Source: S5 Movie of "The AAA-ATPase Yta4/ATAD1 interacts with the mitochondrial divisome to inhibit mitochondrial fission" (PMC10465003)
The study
The authors work in the fission yeast Schizosaccharomyces pombe and ask whether Yta4, an AAA-ATPase of the mitochondrial outer membrane (homolog of budding yeast Msp1 and human ATAD1), has a role in mitochondrial shape and dynamics. They compare wild-type cells with cells lacking the yta4 gene.

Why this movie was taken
It is one of a set of four, wild-type or yta4-deleted cells, each with 0 or 0.5 µM FCCP, an uncoupler of mitochondrial oxidative phosphorylation. This one shows wild-type cells with 0.5 µM FCCP. Cells are stuck to a polylysine-coated coverslip in a flow chamber, and imaging starts immediately after the drug medium is put in. The single grey channel is Sdh2-mCherry, a mitochondrial protein tagged at its own locus, so bright signal marks mitochondria; cell outlines are not labelled. Spinning-disk confocal, shown as maximum projections (11 planes over 5 µm). One panel, one frame per minute, printed clock from 0 to 17 min. No scale bar in the frames.

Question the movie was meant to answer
What happens, if anything, to the shape and number of mitochondria in wild-type cells over time in 0.5 µM FCCP?

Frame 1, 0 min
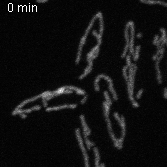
Each fission yeast cell here carries its mitochondria as a few long tubules stretched along the rod's long axis. In S. pombe these tubules lie near the cortex, largely attached along microtubules, and their length reflects a balance between division by the dynamin-related GTPase Dnm1 and fusion of the outer and inner membranes. Sdh2-mCherry, the iron-sulphur subunit of complex II, sits on the matrix face of the inner membrane, so it reports the shape of the inner compartment, not its membrane potential or the outer membrane where Yta4 resides.

FCCP carries protons across the inner membrane and dissipates the gradient that drives ATP synthesis and protein import. In many other cells, uncoupling blocks inner-membrane fusion and leaves division unopposed; the question is whether wild-type yeast respond this way at 0.5 µM, as a reference for cells lacking yta4.

At drug addition the network is still predominantly tubular: mitochondria run along both sides of several cells and bend round their tips as hairpins, with branches or overlaps that the projection cannot separate. A few short pieces lie beside the long tubules, probably from ordinary division, so some separate mitochondria exist from the start. The tubules are even in width, without obvious swelling or beading.

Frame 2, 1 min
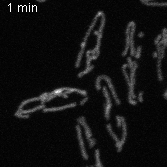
The mitochondria are still mostly long tubules, but the first probable division has appeared. In the central cell, the tubule that ran unbroken from mid-cell toward the lower tip now has a clear gap, with two free ends facing each other. A clean break without prior swelling fits Dnm1-type scission, although neither Dnm1 nor the outer membrane is labelled, so a thinned inner compartment could still be bridged. In the neighbouring long cell, the upper hairpin and lower tubules also look more separate, though overlap there makes a cut less certain.

Elsewhere, the tubules mainly rearrange: a compact cluster in the uppermost cell opens into a small loop, and two ends in the leftmost cell come together, which could be contact, overlap or fusion. One minute is too short to attribute the break to FCCP, since ordinary division also produces such gaps; whether the ends stay apart and breaks accumulate will be more telling.

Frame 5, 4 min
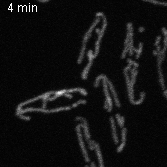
Division and apparent joining are both going on, so the network is being remodelled but has not collapsed into fragments. In the lower half of the central cell, the U-shaped mitochondrion holds together until 3 min, then by 4 min has become a straight rod, a short piece near mid-cell and a curved piece at the tip. Two separations within about a minute fit Dnm1-type scission, and the earlier mid-cell gap has stayed open, which favours true division there.

Against this, the separate piece at the lower tip of the neighbouring long cell has become continuous with its tubule as a smooth hook, and gaps along the leftmost cell's lower tubule have closed, although a narrow spot remains near its tip. In the cell below it, two parallel tubules met at the tip as a hairpin by 2 min and are still linked. These could be fusions or end-to-end contacts; only matrix mixing would show that the inner membranes joined. If they are fusions, uncoupling is probably still incomplete, or has not yet stopped fusion. The central cell's breaks need not be drug-driven, since wild-type tubules without FCCP also part over their first 4 min.

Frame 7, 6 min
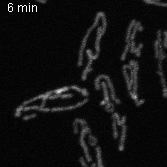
Division is now separating pieces in several cells while ends join elsewhere, so separate mitochondria are not yet accumulating. In the leftmost cell, the short tail at the outer tip detaches by 5 min and stays separate. In the cell below it, one tubule is cut on one side of a compact segment by 5 min and apparently on the other by 6 min, leaving a short mitochondrion. In the long neighbour, the hairpin at the upper tip opens at its bend by 5 min and leaves two arms of unequal length. Ends that stay free for a minute favour scission, probably by Dnm1, over brief thinning. The central cell's inner tubule only touched the hairpin bend at 4 min and lies just short of it at 5 min, so losing a contact explains that parting as well as division does.

The central cell's three lower pieces, however, now meet in a zigzag, so the earlier separations there were not lasting. In the long neighbour, the isolated dot near the upper tip appears to have joined one of the freed arms. Fusion or simple contact could explain both. Most tubules keep their width, with no general swelling; the compact segments could be folded or looped tubules.

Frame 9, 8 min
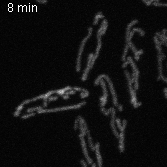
Division and rejoining both remain active, and the clearest new division is in the uppermost cell. Its hairpin is still continuous round the tip at 7 min. By 8 min one arm has parted cleanly from a short cap, and the cap looks nearly severed from the other arm too, which fits closely spaced Dnm1-type scissions. In the leftmost cell, an inner tubule has broken into short segments, though crowding could hide connections.

Several earlier gaps have closed, however. In the cell below the leftmost one, the compact segment now forms part of a continuous tubule. In the central cell, the inner tubule meets the hairpin bend again, and a small mid-cell ring, isolated at 7 min, has opened into a curve linking upper and lower tubules. In the long neighbour, the arch of the lower tubules has reached the upper ones, closing the mid-cell gap between the two sets. The leftmost cell's detached tail also touches its neighbour.

Joining therefore still keeps pace with division. If these contacts are true fusions, the drug has not yet abolished fusion; end-to-end contact remains possible. Most tubules are still long and even in width.

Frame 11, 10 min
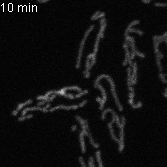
Division is now producing breaks in several cells, but joining continues, so the mitochondria become more segmented without breaking down into fragments. In the uppermost cell, the cap is cut from both arms by 9 min, which briefly leaves it as a separate short mitochondrion. In the central cell, the mid-cell link between upper and lower tubules parts by 9 min and stays open, so the 8 min join was either a passing contact or a fusion soon cut again. In the leftmost cell, the long upper tubule, unbroken at 9 min, has lost its outer-tip portion by 10 min. In the cell below it, a short side piece detaches and remains as an isolated dot, and the inner tubule separates from its lower partner. These clean gaps fit Dnm1-type scission.

Conversely, the uppermost cell's cap meets one arm again by 10 min. A small end piece cut from the leftmost cell's lower tubule at 9 min is back in line by 10 min, and inner segments near that end now close a loop with the upper tubule. The long neighbour's upper and lower tubules stay linked through mid-cell. Fusion may therefore persist, though contact could look identical. Tubules show no general swelling.

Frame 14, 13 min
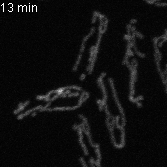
Joining outpaces division over these three minutes, so the mitochondria become more continuous. The central cell's left hairpin arm links to the lower tubules by 11 min. By 12 min the right arm has parted from the bend at the upper tip, while its other end has met the lower right tubule. By 13 min two long tubules span the cell and meet round the lower tip, so that division was offset by joins elsewhere.

In the cell below the leftmost one, the isolated dot has rejoined as a side branch, and a tubule stays linked to its lower partner. The leftmost cell's lower tubule now meets the inner-tip loop. Conversely, the uppermost cell sheds a small piece from its lower end by 12 min, which stays separate, probably through Dnm1 scission.

The greater segmentation I noted at 10 min has not lasted. Links that persist for one to two minutes as tubules move favour fusion over chance contact, without proving matrix mixing. Uncoupling at this dose has therefore probably not abolished fusion, though membrane potential is unmeasured here.

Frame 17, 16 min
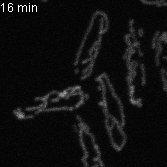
Division and joining remain roughly balanced, and several cells have rebuilt long tubules. The uppermost cell's shed piece rejoins its tubule by 14 min, and its left arm reconnects round the tip by 15 to 16 min, although a new dot then lies beyond that arm's free end. The central cell is again a hairpin at its upper tip, and in the cell below the leftmost one a broken tubule becomes continuous by 16 min.

Division is clearest in the long neighbour. One side branch leaves a dot that stays separate, while another lengthens until 15 min and is then cut, releasing a short rod. Pulling may help that scission, probably by Dnm1, but this is a guess. In the leftmost cell, an outer-tip cluster with a short tail separates from the lower tubule by 14 min and is still apart at 16 min. In the cell below it, the side piece that had rejoined comes free again by 14 min, so that join was brief.

These reconnections after a quarter of an hour in FCCP strengthen the case that fusion persists, though contact remains possible. Local breaks have not become lasting, field-wide fragmentation.

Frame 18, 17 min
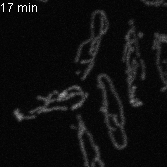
Division is clearest in the leftmost cell this minute, while long tubules persist elsewhere. The lower tubule there, already thin near the inner tip a minute earlier, is now cut at that spot with two free ends, as expected of Dnm1-type scission, though a lost contact would look alike. Its cross-link to the upper tubules holds, one inner segment meets the branch beside it, and the tail of the outer-tip cluster comes up against the lower tubule, so joining may also continue in the same cell.

In the uppermost cell, the left arm swings inward at mid-cell and meets the opposite tubules, probably after losing a cortical or microtubule attachment; crossing and fusion look alike in projection. Its dot stays separate. The central cell remains a long, nearly closed loop. In the long neighbour, a dot separates at the upper tip while the released rod drifts close to a branch.

Over 17 min in 0.5 µM FCCP, these wild-type mitochondria keep remodelling without sustained, general fragmentation. Wild-type tubules without the drug also keep parting and rejoining without a rise in number, so FCCP has caused no obvious extra breakage; a modest change in division or fusion rate could still be hidden in so few cells.

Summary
Wild-type *S. pombe* mitochondria are cortical tubules. In other work, Dnm1 divides them, fusion rejoins them, and attachment to microtubules holds them along the cell and hinders division (PMC10112971). Sdh2-mCherry follows their inner compartment. FCCP should lower the proton gradient; in human cells, a related uncoupler fragments mitochondria only once the membrane potential falls below a threshold, with loss of the fusion-active OPA1 forms (PMC5346411).

At 0 min the mitochondria are mostly long tubules and hairpins, with a few short pieces. Breaks peak locally at different times: the central cell's lower mitochondrion is in three pieces at 4 min, and the uppermost cell's hairpin parts at 8 min, freeing its tip cap by 9 min. Many ends later meet again. The long neighbour's upper and lower tubules join across mid-cell from about 7 to 8 min. By 13 min long tubules span the central cell and join round its lower tip, and by 17 min they form a nearly closed loop. The uppermost cell is again continuous round its tip. The long neighbour releases new dots and a rod late on. Tubules neither swell nor bead generally, so remodelling continues with apparent fusion, probably still balancing division.

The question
In these wild-type cells, mitochondria stay mostly tubular for 17 min in 0.5 µM FCCP, and their number fluctuates without a sustained rise. Separate pieces in the field average about 12 over the first 6 min, reach 14 to 15 at 9 to 10 min, and average about 10 over the last 6 min. The central cell shows this best: about two visible pieces at 0 min, about four at 4 min, and one nearly continuous loop at 17 min. Against this, the leftmost cell has a separate outer-tip cluster from 14 to 16 min, and the long neighbour ends with a rod and dots.

In the companion movies, wild-type cells without FCCP also break and rejoin without a rise (about 10 pieces early, 8 late), whereas cells lacking yta4 in 0.5 µM FCCP go from about 16 to 24 pieces. That contrast fits a role for Yta4 in keeping mitochondria connected when they are uncoupled, and argues that the steady number here is not just an inability to see fragmentation. Overlap in projection still hides connections, and one field per condition cannot exclude a modest effect of FCCP on division or fusion rates. A membrane-potential readout and more cells are needed.

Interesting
First, breaks occur at or near tip bends: in the uppermost cell (open from 8 min, closed by 15), the central cell (open at 12 to 13 min, closed by 17) and the long neighbour (open by 5 min, still two arms at 8). Bends may favour scission, perhaps because tubules lose microtubule protection where they turn, and confinement at the tip may keep free ends close enough to rejoin. Confidence is low to moderate with three cells. Mapping Dnm1 and microtubules against curvature, and matrix photoactivation to test joining, would check this.

Second, a knot about three times as bright as a typical tubule stays at a similar place in the leftmost cell from 0 to 17 min while nearby tubules rearrange. It could be stacked tubules or a tethered site. The persistence is clear, the cause is not. Unprojected stacks and microtubule depolymerisation would help separate these.

Third, a long-neighbour branch lengthened until 15 min, then released a rod that lies close to the branch at 17 min. Pulling might promote scission. Confidence is low from one event; imaging microtubules and Dnm1 together, with and without microtubules, would test it.

